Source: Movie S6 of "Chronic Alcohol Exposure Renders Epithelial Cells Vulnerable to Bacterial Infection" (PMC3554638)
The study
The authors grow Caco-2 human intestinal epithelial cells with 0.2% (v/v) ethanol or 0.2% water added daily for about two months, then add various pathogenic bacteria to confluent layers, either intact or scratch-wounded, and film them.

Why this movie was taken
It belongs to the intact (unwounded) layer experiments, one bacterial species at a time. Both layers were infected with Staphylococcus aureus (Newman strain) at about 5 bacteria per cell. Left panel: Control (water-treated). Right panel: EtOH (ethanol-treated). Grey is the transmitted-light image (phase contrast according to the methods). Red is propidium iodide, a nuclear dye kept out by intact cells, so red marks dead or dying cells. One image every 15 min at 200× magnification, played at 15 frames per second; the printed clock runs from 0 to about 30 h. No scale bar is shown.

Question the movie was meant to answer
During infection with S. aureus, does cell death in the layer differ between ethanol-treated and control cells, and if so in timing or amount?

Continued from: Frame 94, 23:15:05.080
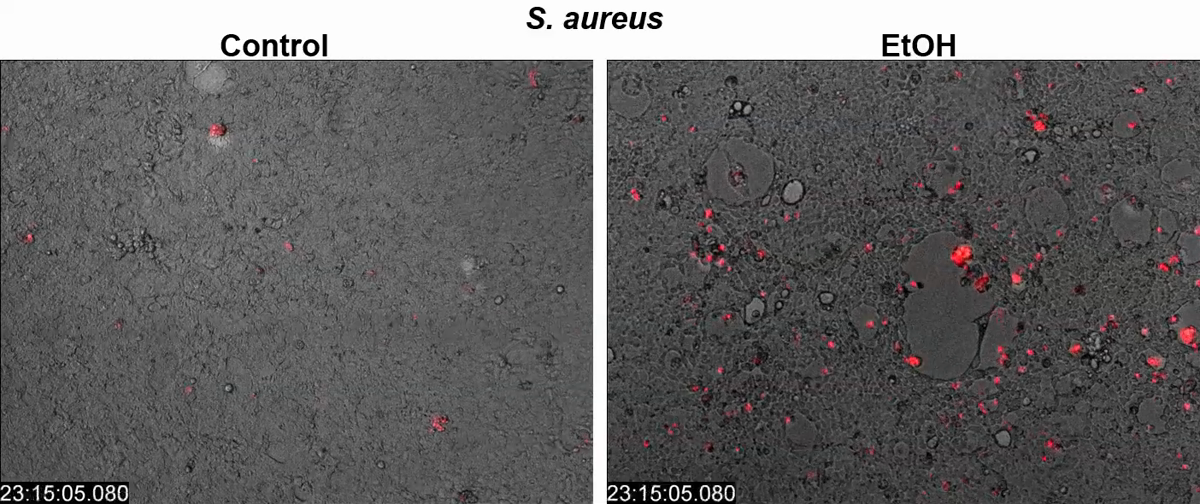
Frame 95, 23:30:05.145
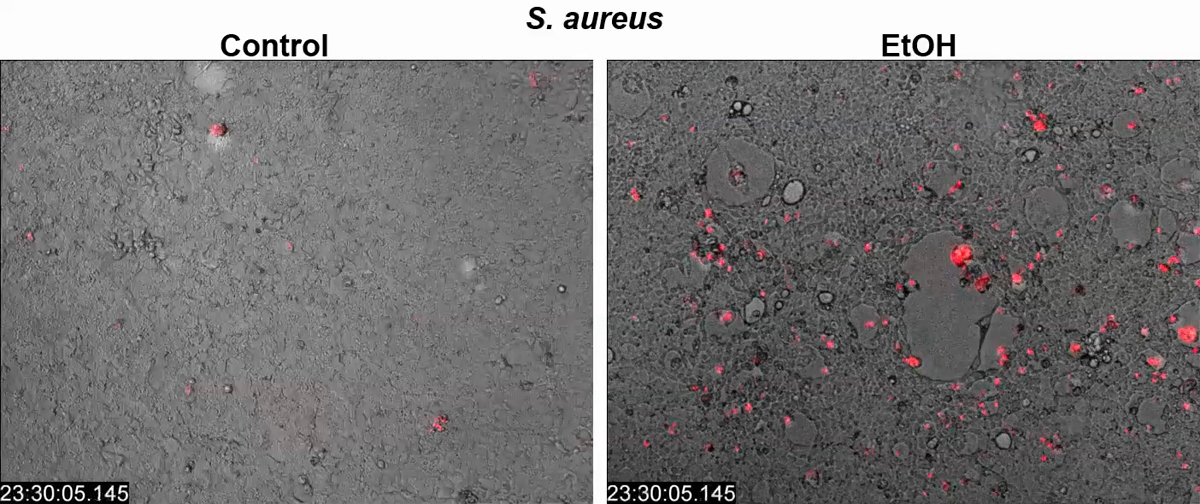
Cell death in the ethanol-adapted epithelium continues its steady climb in these 15 minutes, without a sudden collapse. The number of propidium-positive spots rises by about a fifth, from roughly 100 to 120, scattered across the sheet and clustered around the central breach and on the far side. Both panels brighten abruptly, so part of the change could be optical, but no matching rise appears in control. The breach keeps nearly the same outline, its bright dead mass still attached at the margin and the dark strand still separating it from the smaller gap alongside. The newer rounded spaces also persist, including the one holding a partly stained clump. Cells bordering these openings are probably still losing adhesion, but retraction is too slow to show over one interval.

The control sheet stays continuous, and its main propidium-positive clusters recruit no neighbours. The paler texture, faint diffuse propidium haze and loss of a few weak spots come with the brightening, so they are not evidence of cells separating, dying or recovering.

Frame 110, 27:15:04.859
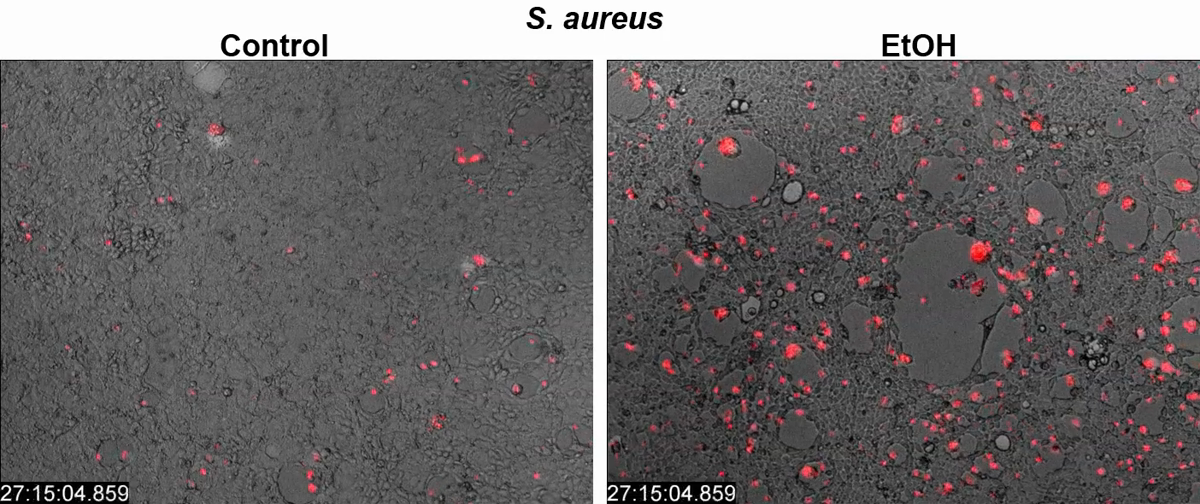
The control epithelium now begins its own rise in membrane failure, four to five hours after the ethanol-adapted layer reached a comparable rise above its own baseline. It stays near baseline until about 24 h 45 min; from 25 h 15 min to 26 h, scattered cells become propidium-positive, and more follow by 27 h 15 min, mainly toward the lower and far edges. Small rounded clearings appear there too, some holding stained cells, as in the ethanol-adapted layer. The same process is therefore probably under way, later and so far milder, consistent with toxin reaching an effective dose sooner for ethanol-adapted cells or with their weaker resistance.

In the ethanol-adapted layer, death continues to spread as many small clearings gain bright clumps, and stained spots roughly double to about 250. In the large clearing away from the breach, the partly stained clump compacts and moves to the rim, fully stained by 25 h 30 min, so detachment preceded full permeabilization there. The central breach still widens, by about a third over nearly four hours, but most new deaths lie at many separate sites away from its edge.

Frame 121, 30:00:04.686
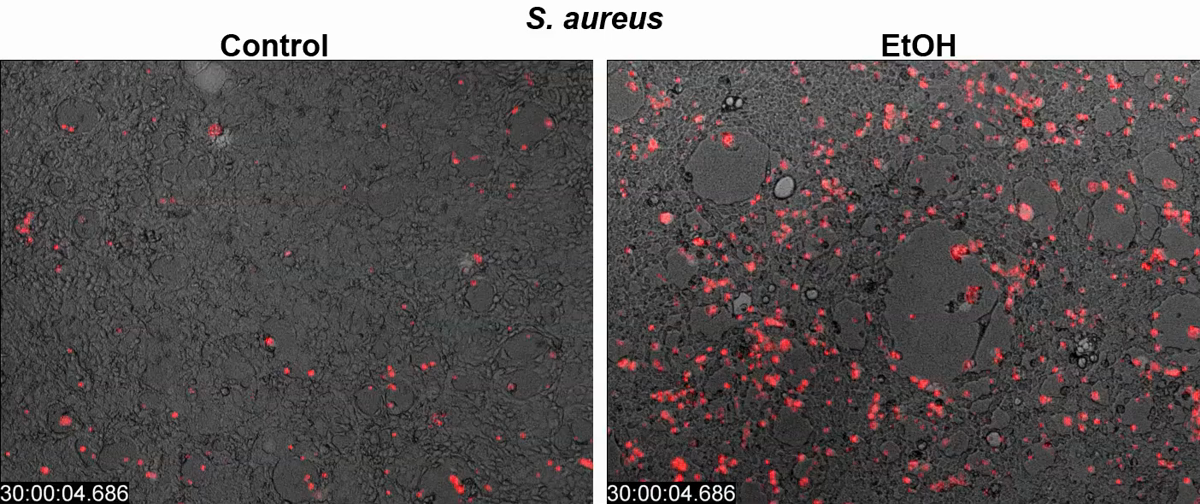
The ethanol-adapted epithelium is now dying within the sheet itself, not mainly around its clearings. From about 28 h 15 min, propidium-positive cells multiply near the upper edge, and by 30 h dense groups fill the area between the central breach and the near lower corner, with the steepest rise in the last half hour. Many are cells still packed among neighbours, and the breach and large clearings barely widen, so lysis is outpacing retraction. Accumulated toxin is a likely cause, though nutrient depletion or acid from bacterial growth could add to it. The older dead masses at the clearing rims shrink or dim, probably by shedding fragments or losing nucleic acid.

The control layer's rise continues slowly: small groups stain along its lower and near edges, and more rounded clearings appear, yet most cells still exclude dye. In these two fields, ethanol-adapted cells die earlier and in greater numbers, even allowing for their slightly higher baseline.

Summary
A confluent Caco-2 epithelium seals itself with cell junctions and pumps fluid; *S. aureus* can attack such a barrier with junction-damaging, pore-forming toxins. Both layers excluded propidium from most cells at time zero, although the ethanol-adapted layer already held more dark bodies, stained cells and clear cavities. For about 20 h, propidium-positive cells rose only modestly. Fluid-filled spaces, probably domes or blisters, formed, merged and collapsed in both layers, more in the ethanol-adapted one; similar spaces swell and shrink in the study's uninfected movie, so they need not be damage. In the ethanol-adapted layer a breach opened at about 11 h 30 min to 12 h, at a clump that already held stained cells at the start. It absorbed neighbouring compartments and widened steadily until about 27 to 28 h, as living cells probably retracted. Propidium-positive cells climbed there from about 19 h 30 min, spread across the layer after 21 h as new clearings opened, and accelerated after 28 h 15 min within the sheet. The control layer began a milder rise at about 25 h 30 min, with small clearings and scattered deaths, yet most cells still excluded dye at 30 h. Rising toxin could explain the lag, but bacteria and toxin were not visible.

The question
Yes, in these fields: cell death differs in both timing and amount. The ethanol-adapted layer starts with about 1.5 times the control's stained area (0 h), and both stay low at 10 h 15 min. By 23 h 15 min its stained area is over three times its 17 h level while control remains near baseline; control rises only from about 25 h 30 min, roughly four to five hours later. At 30 h the ethanol-adapted layer has nearly nine times the stained area and about five times the stained spots, far beyond its baseline excess. The two panels dim alike, so display does not explain this. In the study's uninfected movie, ethanol-adapted cells also start with more stained area, but neither layer rises over 25 h, so the late rise depends on infection. The causal answer is still partial: there is one field per condition, and shed dead cells may escape counting.

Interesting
1. A local breach precedes widespread lysis. It opens eight to ten hours before the layer-wide propidium rise, suggesting that adhesion can fail before most membranes do. It began at a clump already holding stained cells, however, so local death may have seeded it, and many other clear spaces are domes. Confidence is low to moderate. Test: image E-cadherin and transepithelial resistance with propidium, using alpha-toxin-deficient bacteria or ADAM10 inhibition.

2. Ethanol-adapted cells hold more clear cavities before infection acts, and these turn over for hours. They could reflect altered ion transport, polarity or adhesion. The difference is clear in these fields, but both layers make such spaces in the uninfected movie, so its generality and cause are uncertain. Test: confocal z-stacks of uninfected layers with apical markers, with ouabain to block the sodium pump.

3. Late death arises at many separate sites rather than spreading from the breach edge, and the control layer later shows similar clearings. This suggests a shared, diffusible stress, such as toxin or acidified, depleted medium, with ethanol lowering tolerance. Confidence is moderate for the pattern, low for the cause. Test: apply filtered late-infection medium, with and without toxin neutralization or buffering and nutrients, and measure bacterial numbers on both layers.

